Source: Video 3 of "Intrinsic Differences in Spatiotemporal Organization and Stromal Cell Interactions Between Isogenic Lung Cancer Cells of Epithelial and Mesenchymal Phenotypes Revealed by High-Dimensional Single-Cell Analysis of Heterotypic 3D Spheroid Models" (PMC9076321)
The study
The authors build 3D spheroid cultures from human non-small cell lung cancer cells that are sensitive or resistant to EGFR inhibitors, alone or mixed with fibroblasts, and examine how the cells aggregate and arrange themselves.

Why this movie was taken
It is one of the IncuCyte live-imaging spheroid formation assays. ER3 cells, an erlotinib-resistant clone of HCC827, stably express GFP (green, marks the cancer cells). Cells were seeded and centrifuged in a round-bottom ultra-low attachment well. Single panel, 4x objective, one image every 2 h, printed clock from day 0, 0:00 to day 1, 0:00. Scale bar 800 µm; field 4.25 x 3.17 mm. Unsure: the file number suggests Video S3 (ER3-GFP mixed with SV80 fibroblasts expressing dsRed, red), but only green is seen in the first and last frames, which fits Video S1 (ER3-GFP alone) better. Whether fibroblasts are present is therefore not certain.

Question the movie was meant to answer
How does the distribution of the GFP-labelled cells in the well change over the first day after seeding, and what kind of structure, if any, do they form?

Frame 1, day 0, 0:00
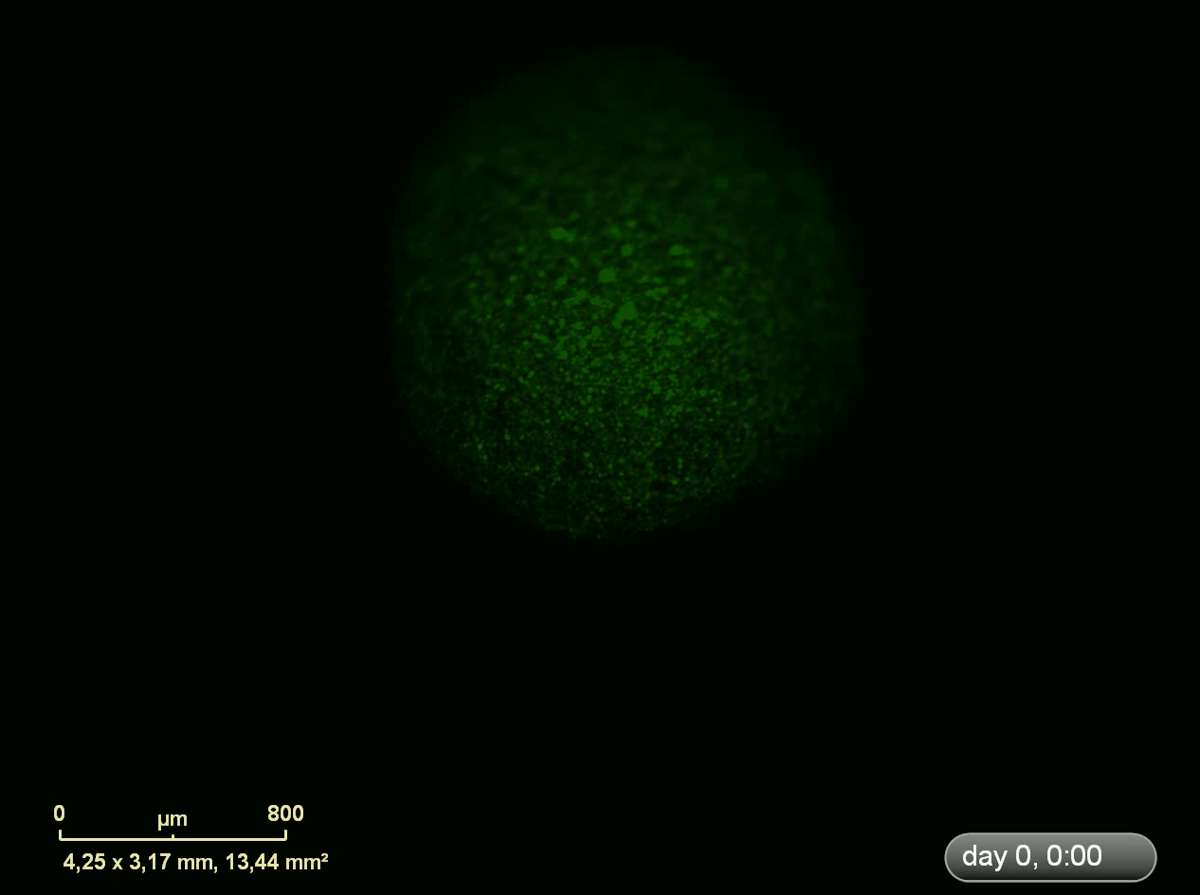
The system is a population of ER3 lung cancer cells, an erlotinib-resistant clone of HCC827, resting in a round-bottom well whose coating blocks attachment. With little substrate to grip, cells can hold mainly one another. In mammary epithelial and breast cancer lines, isolated cells first aggregate and then compact, and E-cadherin, actin and microtubules drive both steps (PMC6361217). Which cadherin ER3 uses is open, because resistant HCC827 subclones can turn mesenchymal (PMC5520494). The experiment asks how far this clone gets along that path in a day. Stable GFP reports where the cancer cells are. No dsRed is detectable here, whereas it is strong in the fibroblast-containing wells of the same assay, so this well most probably holds ER3 alone.

At time zero the cells have been gathered by centrifugation but have not organised. They lie as a broad, roughly circular carpet about 1.7 mm across, in which many single cells still appear as separate points with dark gaps between them. A few larger patches, some near 80 µm, are probably clumps carried over from incomplete dissociation or formed during spinning, since little time has passed for active assembly. Part of the carpet looks smeared, probably because the curved well floor lifts those cells out of focus, so dimness there need not mean fewer cells or less GFP.

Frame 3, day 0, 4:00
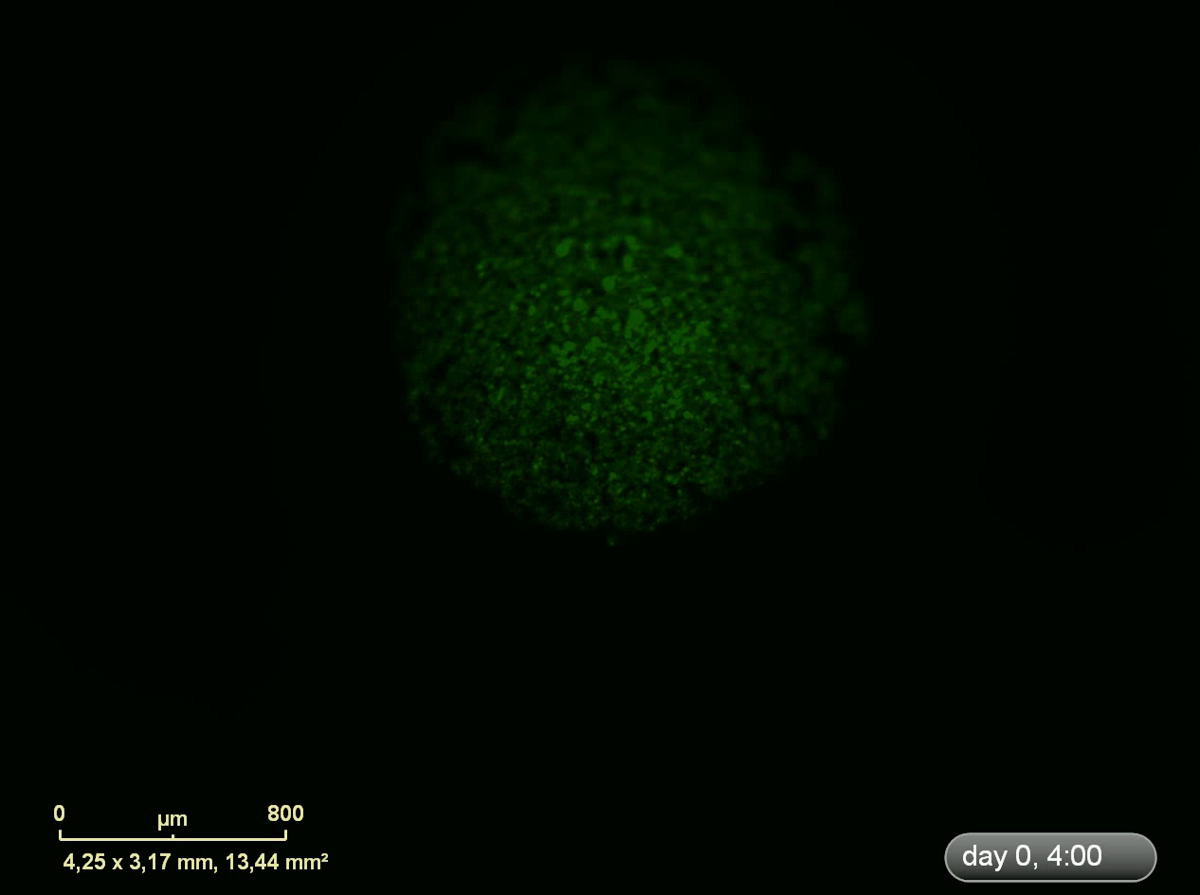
The cancer cells are now gripping their nearest neighbours and gathering into many small local clusters, while the population as a whole has only begun to contract. The fine carpet of separate points has become coarser and patchier, slightly by 2:00 and more clearly by 4:00. Dark gaps have opened, mainly near the rim, where the smooth edge is now ragged and notched. The carpet still spans about 1.7 mm, although the area it covers has fallen by about a tenth. Cells have probably been drawn out of the gaps mainly into adjoining clusters rather than swept toward the centre.

The order suggests that adhesion and short-range pulling lead and sheet-wide tension follows: cells show no measurable convergence up to 2:00, then draw together by 2 to 3% along both axes by 4:00. Rim cells have neighbours on one side only, which may be why the sheet tears there first. Sliding down the curved floor could contribute to the convergence, but would not by itself produce local clusters. Detachment or death of rim cells cannot be excluded. The larger starting clumps persist, so they are cohesive. GFP cannot show which adhesion molecules are engaged.

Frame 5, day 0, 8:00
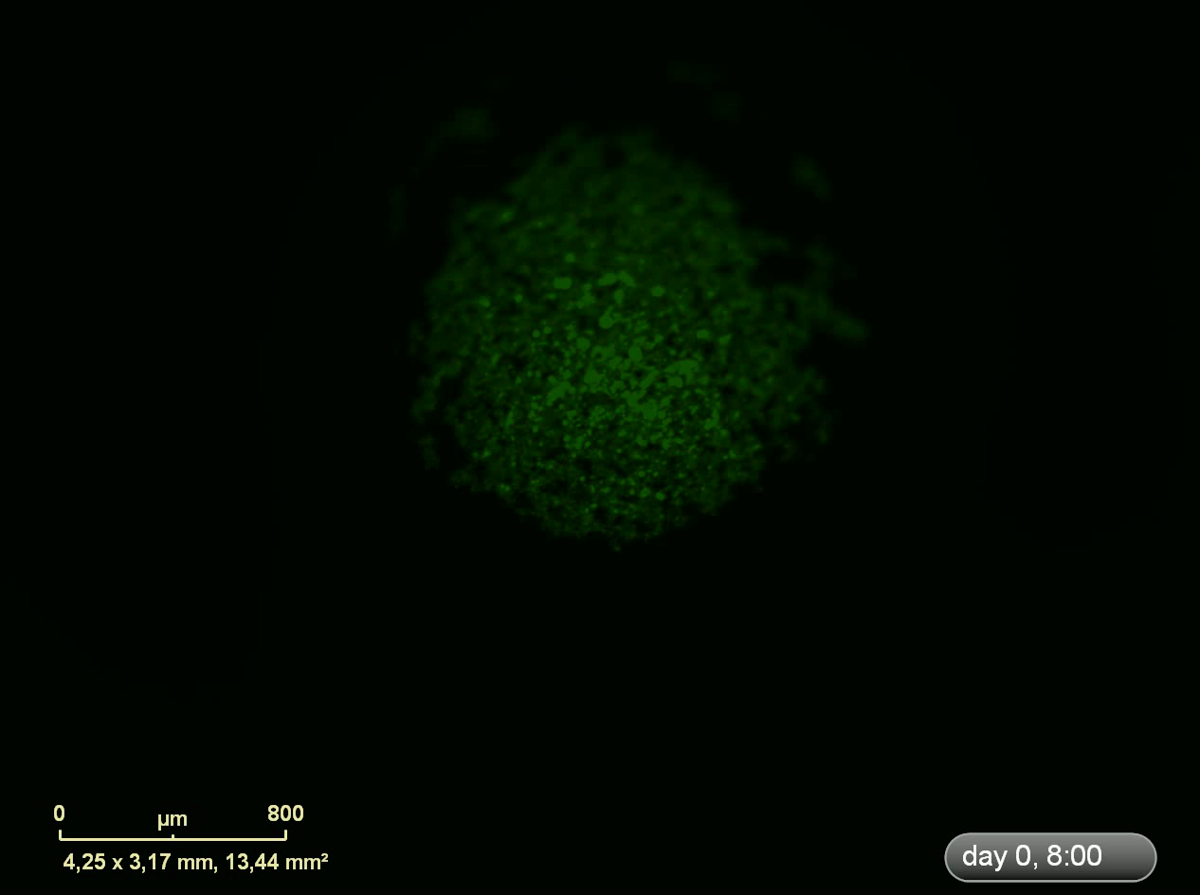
The cancer cells now pull as a connected sheet, so local clustering has given way to contraction of the whole population. The main body has shrunk from about 1.7 to 1.5 mm across, partly because rim pieces were left behind. Within it, neighbouring regions drew together by some 7 to 8%, almost equally along both axes and from edge to edge. Such even shortening is expected if cells throughout the sheet pull on their neighbours, probably through actomyosin acting on the contacts made earlier. The large clumps travel with the sheet, faster after 6:00 than before.

The body also shifted by roughly 100 µm toward its sharply focused side. The shift adds to contraction at the blurred edge, which retracted about 220 µm, and cancels it at the sharp edge, which hardly moved. The blurred cells probably lie higher on the curved floor, so the cohesive sheet may be sliding toward the well's lowest point as it contracts.

The rim gaps became tear lines. Small groups of cells beyond them remain near the old outline, while one side still holds an outlying patch through thin bridges of cells around a hole. The stranded groups show that gravity does not readily move small pieces, though weak attachment could be holding them. Many separate points persist inside, so the cells have not yet fused into a compact spheroid.

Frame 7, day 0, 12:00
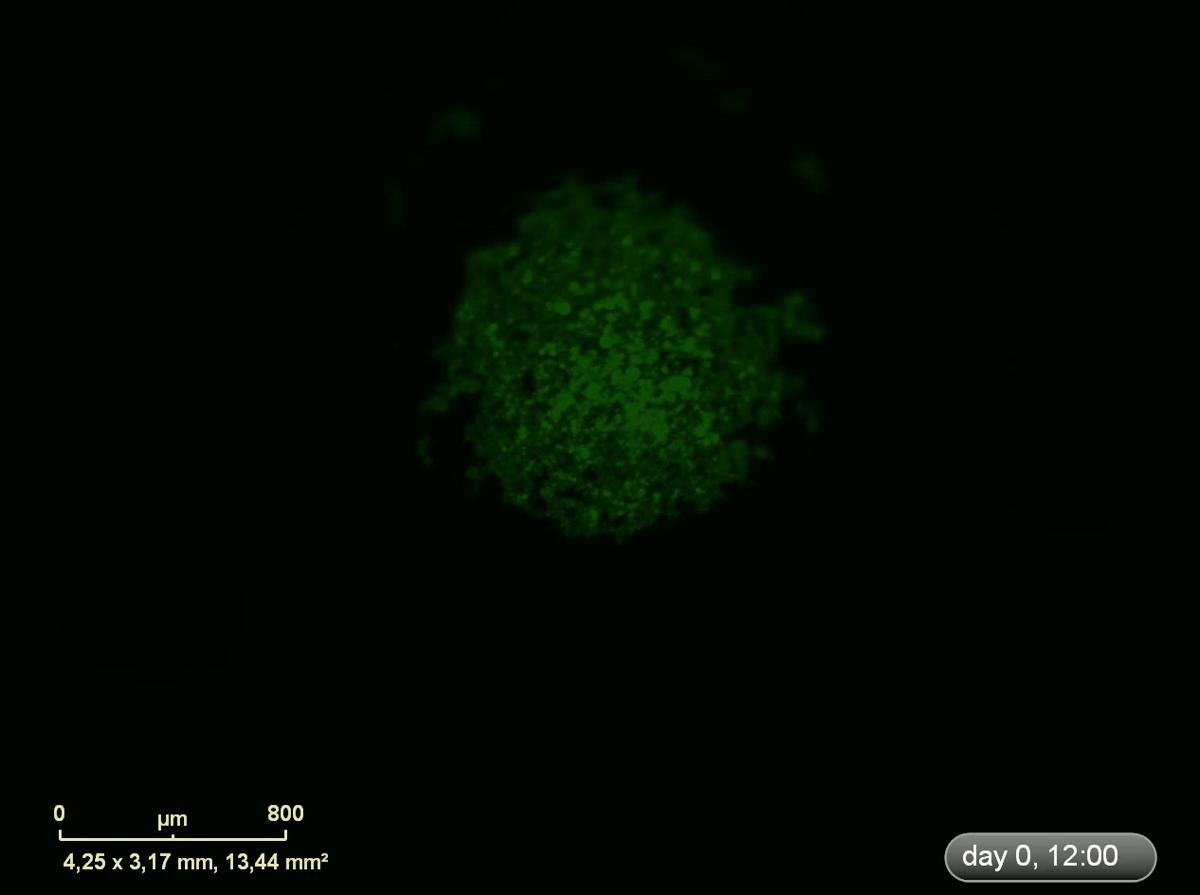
The cancer cells keep contracting as one connected sheet, and the shortening is still spread through its whole body, now at its fastest so far: neighbouring regions draw together by about 11% in four hours along both axes. The sheet's span across the blurred and sharp edges has gone from about 1.5 to 1.3 mm. The blurred edge retracted roughly 160 µm, the nearest large clumps about 90 µm and more central ones about 50 µm, while the sharp edge stayed put. This gradient fits even shortening, probably through actomyosin pulling on shared contacts, combined with a further shift of the whole body by some 75 µm toward the sharp edge. Both flanks also move inward, so contraction is not limited to one direction; the steady edge need not be anchored, because the body's shift offsets its retraction.

Attachment decides which cells join. The outlying patch lost one bridge by 10:00, opening its hole into a notch, yet the remaining link carried it inward. Fully stranded groups barely moved, so connection to the sheet seems to matter more than gravity for bringing cells in. Clumps are crowding at the core, but the ragged outline and internal gaps show it is not yet a compact spheroid.

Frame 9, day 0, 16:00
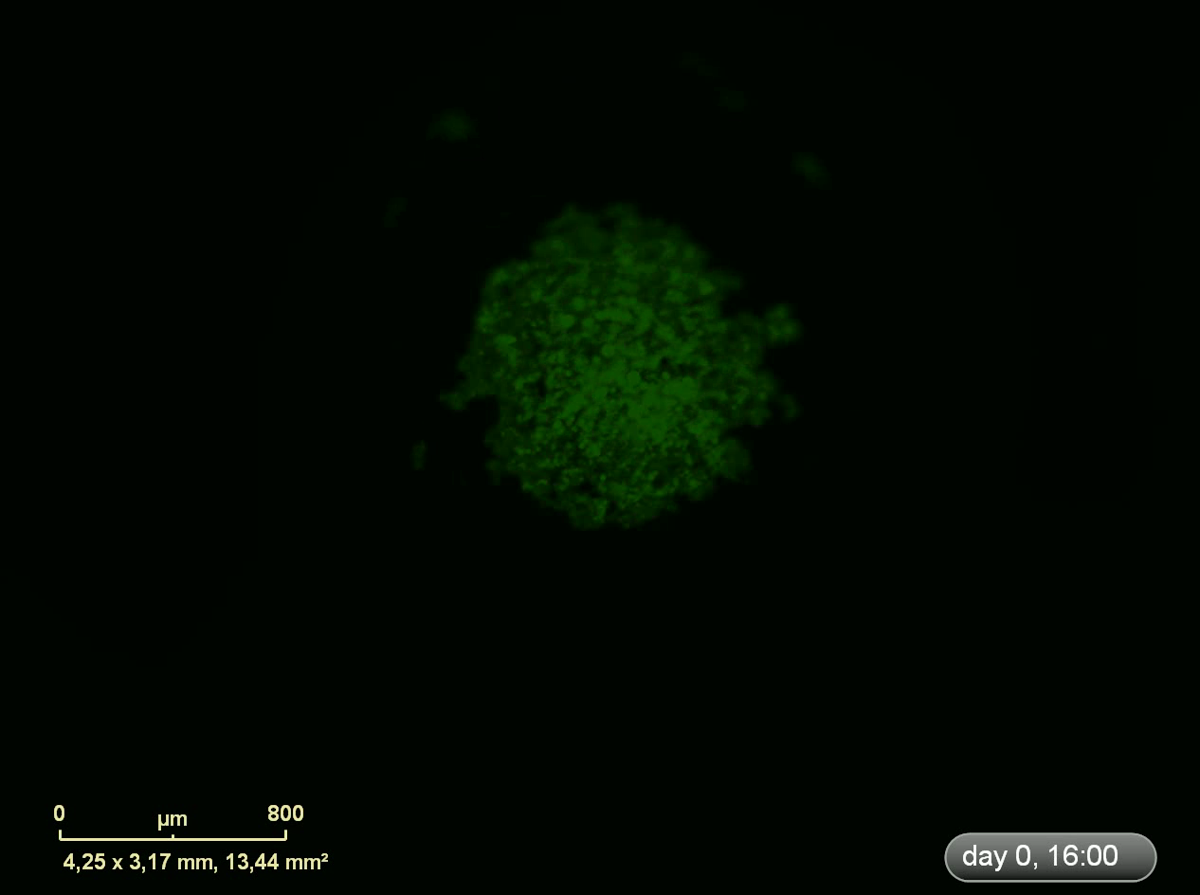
The cancer cells now visibly contract from every side, and the sheet is becoming denser as it shrinks. Its long axis fell from about 1.3 to 1.15 mm. The blurred edge retracted about 95 µm, less than in the previous four hours, while the formerly steady edge moved inward about 40 µm. That edge is therefore not permanently anchored, and a drift of the whole body alone cannot explain opposite edges converging. Cells still draw together by about 10% along both axes, nearly as fast as before. What has changed is the shift of the whole body toward the sharp edge, which has slowed to about 20 µm, perhaps because the sheet is nearing the lowest part of the well.

Inside, separate points blend into coarser patches and the crowded core becomes more continuous. Closer packing and some stacking probably account for the stronger GFP signal there, though a changed focal height could contribute and the brightest cells reach the display limit, so the core's thickness cannot be read from it.

The linked outlying patch was pulled in by some 90 µm and drew together into a rounded knob, so it too compacts locally. Detached groups stayed behind, including one the retreating flank left further away. Remaining notches and internal gaps still indicate a contracting aggregate, with no smooth spheroid yet.

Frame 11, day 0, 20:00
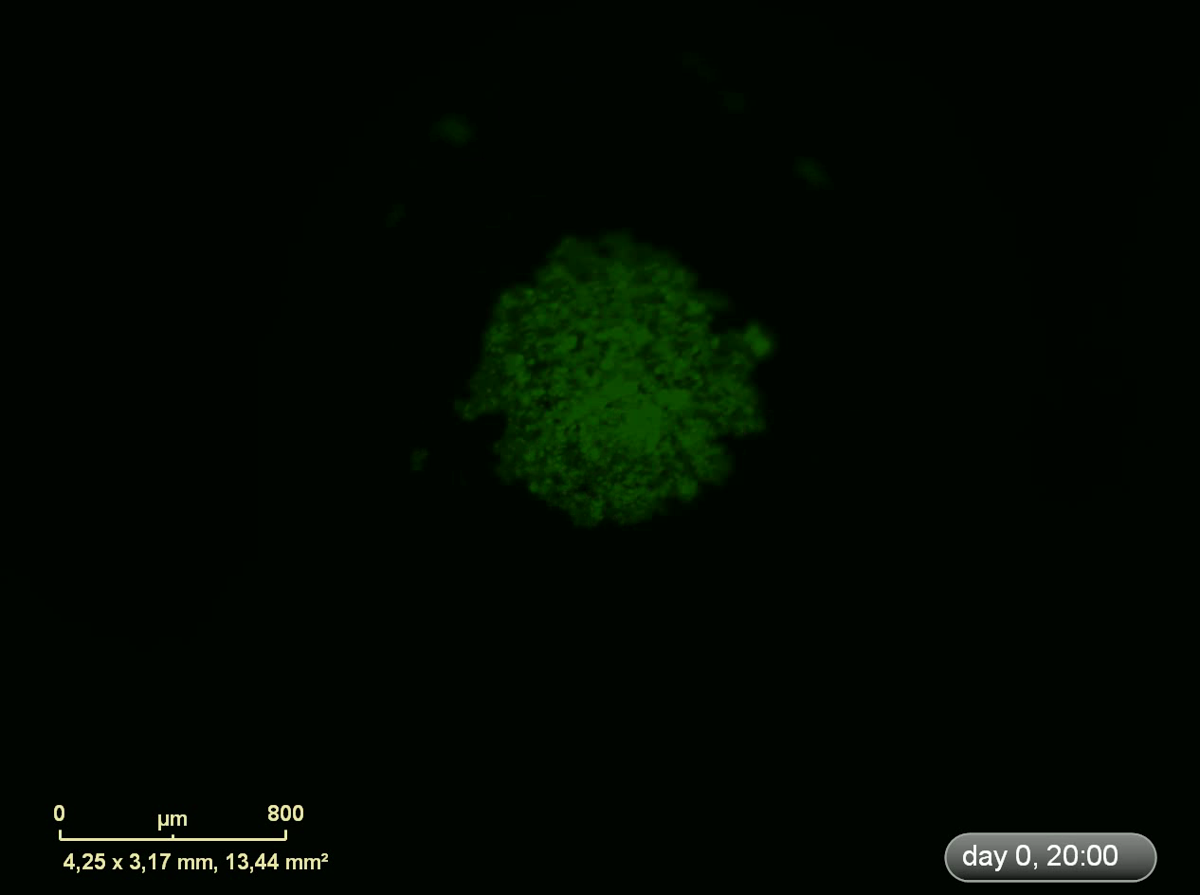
The cancer cell sheet keeps contracting from all sides at nearly its earlier proportional pace. Its long axis fell from about 1.15 to 1.05 mm, compared with a loss of about 0.15 mm in the previous four hours, but part of that difference arises because the sheet is smaller: neighbouring regions still drew together by about 9%, against 10% before. Resistance of packed cells to compression may be beginning to show, without yet dominating. Measured against the stranded groups, which shifted together by a small field offset, the blurred edge retracted about 85 µm and the opposite edge only about 20 µm, because a renewed shift of the whole body, some 35 µm, adds to even contraction.

The sheet is also absorbing its own projections. The linked knob came in by about 100 µm, became tighter and stayed attached, while a smaller projection beside it was still distinct at 18:00 and had merged into the rim by 20:00. Cell cohesion and tension along the edge probably drive this, which would gradually smooth the outline.

Inside, dark gaps have narrowed and the off-centre core looks more continuous, consistent with closer packing or stacking, although slight defocus and display saturation could also blur single cells together. Notches persist and detached groups have not rejoined, so this remains a compacting, irregular aggregate.

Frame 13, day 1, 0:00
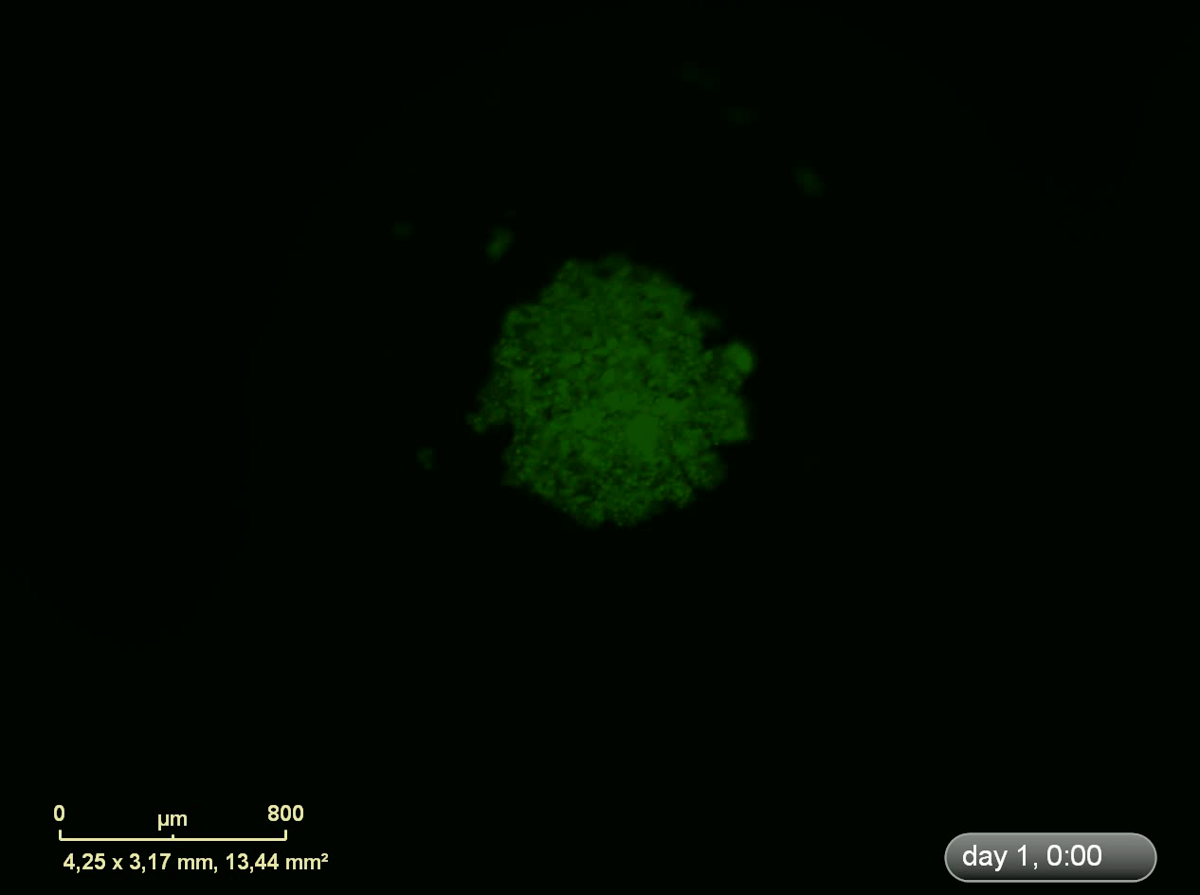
The cancer cells keep compacting as one cohesive aggregate, its long axis falling from about 1.05 to 0.96 mm. Neighbouring regions drew together by about 7%, down from 9% in the previous four hours, so contraction is now slowing even for the aggregate's size, as expected if packed cells resist further compression. Narrower internal gaps suggest tighter packing or stacking, though focus and display saturation may contribute. The linked knob moved in by roughly 70 µm and rounded up, probably through cohesion and contractility among its own cells.

A stranded group near the blurred edge behaved differently. It held its place through 22:00; by 0:00 that place is empty and a sharper group of similar size and total GFP signal lies about 400 µm closer, some 200 µm from the rim. It is probably the same group, which lost its hold and slid down the curved floor, perhaps jarred by plate movement; crawling that fast on a non-adhesive coating is unlikely. Stranded groups can therefore slide once released. The other groups barely moved relative to the well, apart from an offset of about 45 µm that most shared with the aggregate, and the even shortening inside the aggregate still favours cell-generated tension.

By one day, ER3 cells have formed a dense, irregular aggregate, still notched rather than a smooth spheroid.

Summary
ER3 lung cancer cells on a coating that blocks attachment hold mainly one another, so the aggregate's shape probably reflects cell-cell adhesion and contractility, with some help from gravity on the curved floor. At 0:00 the centrifuged cells form a loose, broadly circular carpet about 1.7 mm across. By 4:00 neighbours gather into local clusters and gaps open near the rim, while the sheet as a whole has only begun to contract. By 8:00 the connected sheet has contracted to about 1.5 mm and left small groups stranded beyond tear lines. It then measures about 1.3 mm at 12:00, 1.15 mm at 16:00, 1.05 mm at 20:00 and 0.96 mm at 24:00, while internal gaps narrow and linked projections are drawn in. From 6:00 onward the shortening is nearly equal along both axes and spread evenly through the sheet, about 5% every two hours until 20:00, easing to about 3% by the end. Adhesion followed by actomyosin contraction fits this sequence, but the movie reports only GFP distribution, so the molecules are inferred. Resistant HCC827 subclones are either MET-amplified or have undergone epithelial-mesenchymal transition (PMC5520494), so even the cadherin in use is uncertain.

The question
The GFP-labelled cells go from a wide, granular carpet to one dense, irregular aggregate, shrinking to just under 60% of the starting diameter and about a third of the projected area. A few groups remain outside, and the rim is still notched at 24:00, so the cells have not formed a smooth spheroid. The movie answers the question about distribution clearly: 0:00, 8:00, 12:00 and 24:00 show the sequence. It answers the structural part only partly, because a single projected view cannot separate a thick disc from a sphere, and defocus and display saturation affect apparent packing. In other lines, aggregates that are discs at 24 h became spheres by 48 h (PMC6361217).

No dsRed is detectable, although the paper's two other live-imaging movies show it strongly, one alone and one together with GFP. This well therefore most probably holds ER3 alone, and the file numbers seem not to follow the legend order. In those wells, carpets of similar starting size had shrunk to about 0.65 to 0.7 mm by 8:00 and were smooth, nearly round bodies just under 0.6 mm across at 24:00. ER3 alone is thus slower and less compact, and fibroblasts probably supply much of the pull in the mixture, although only one well of each is shown and cell numbers are unknown.

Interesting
1. The densest core develops off-centre, where large starting clumps crowd together. Clumps might seed compaction, or simply collect at the well's lowest point. Confidence: moderate for the pattern, low for the cause. Test: seed filtered single cells with or without differently labelled clumps, and image in three dimensions.

2. One edge retracts far more than the other, yet shortening inside the sheet is even. The asymmetry comes from the whole body shifting toward its sharply focused side, probably downhill; the mixed aggregate also moved away from its blurred side. Linked patches are pulled in while most detached groups stay put, so continuous contacts probably transmit tension. Confidence: high for even contraction plus a shift, moderate for tension, low for the slope. Test: inhibit myosin II or block cell-cell adhesion, cut bridges with a laser, and rotate the plate between images.

3. Between 22:00 and 24:00 a stranded group seems to jump about 400 µm toward the aggregate. It probably lost its hold and slid, suggesting weak residual attachment; detached groups in the mixed well made similar moves. Confidence: moderate for identity, which matching GFP signal supports, and low for the cause. Test: image every few minutes, tilt wells, and compare coatings and inert beads.

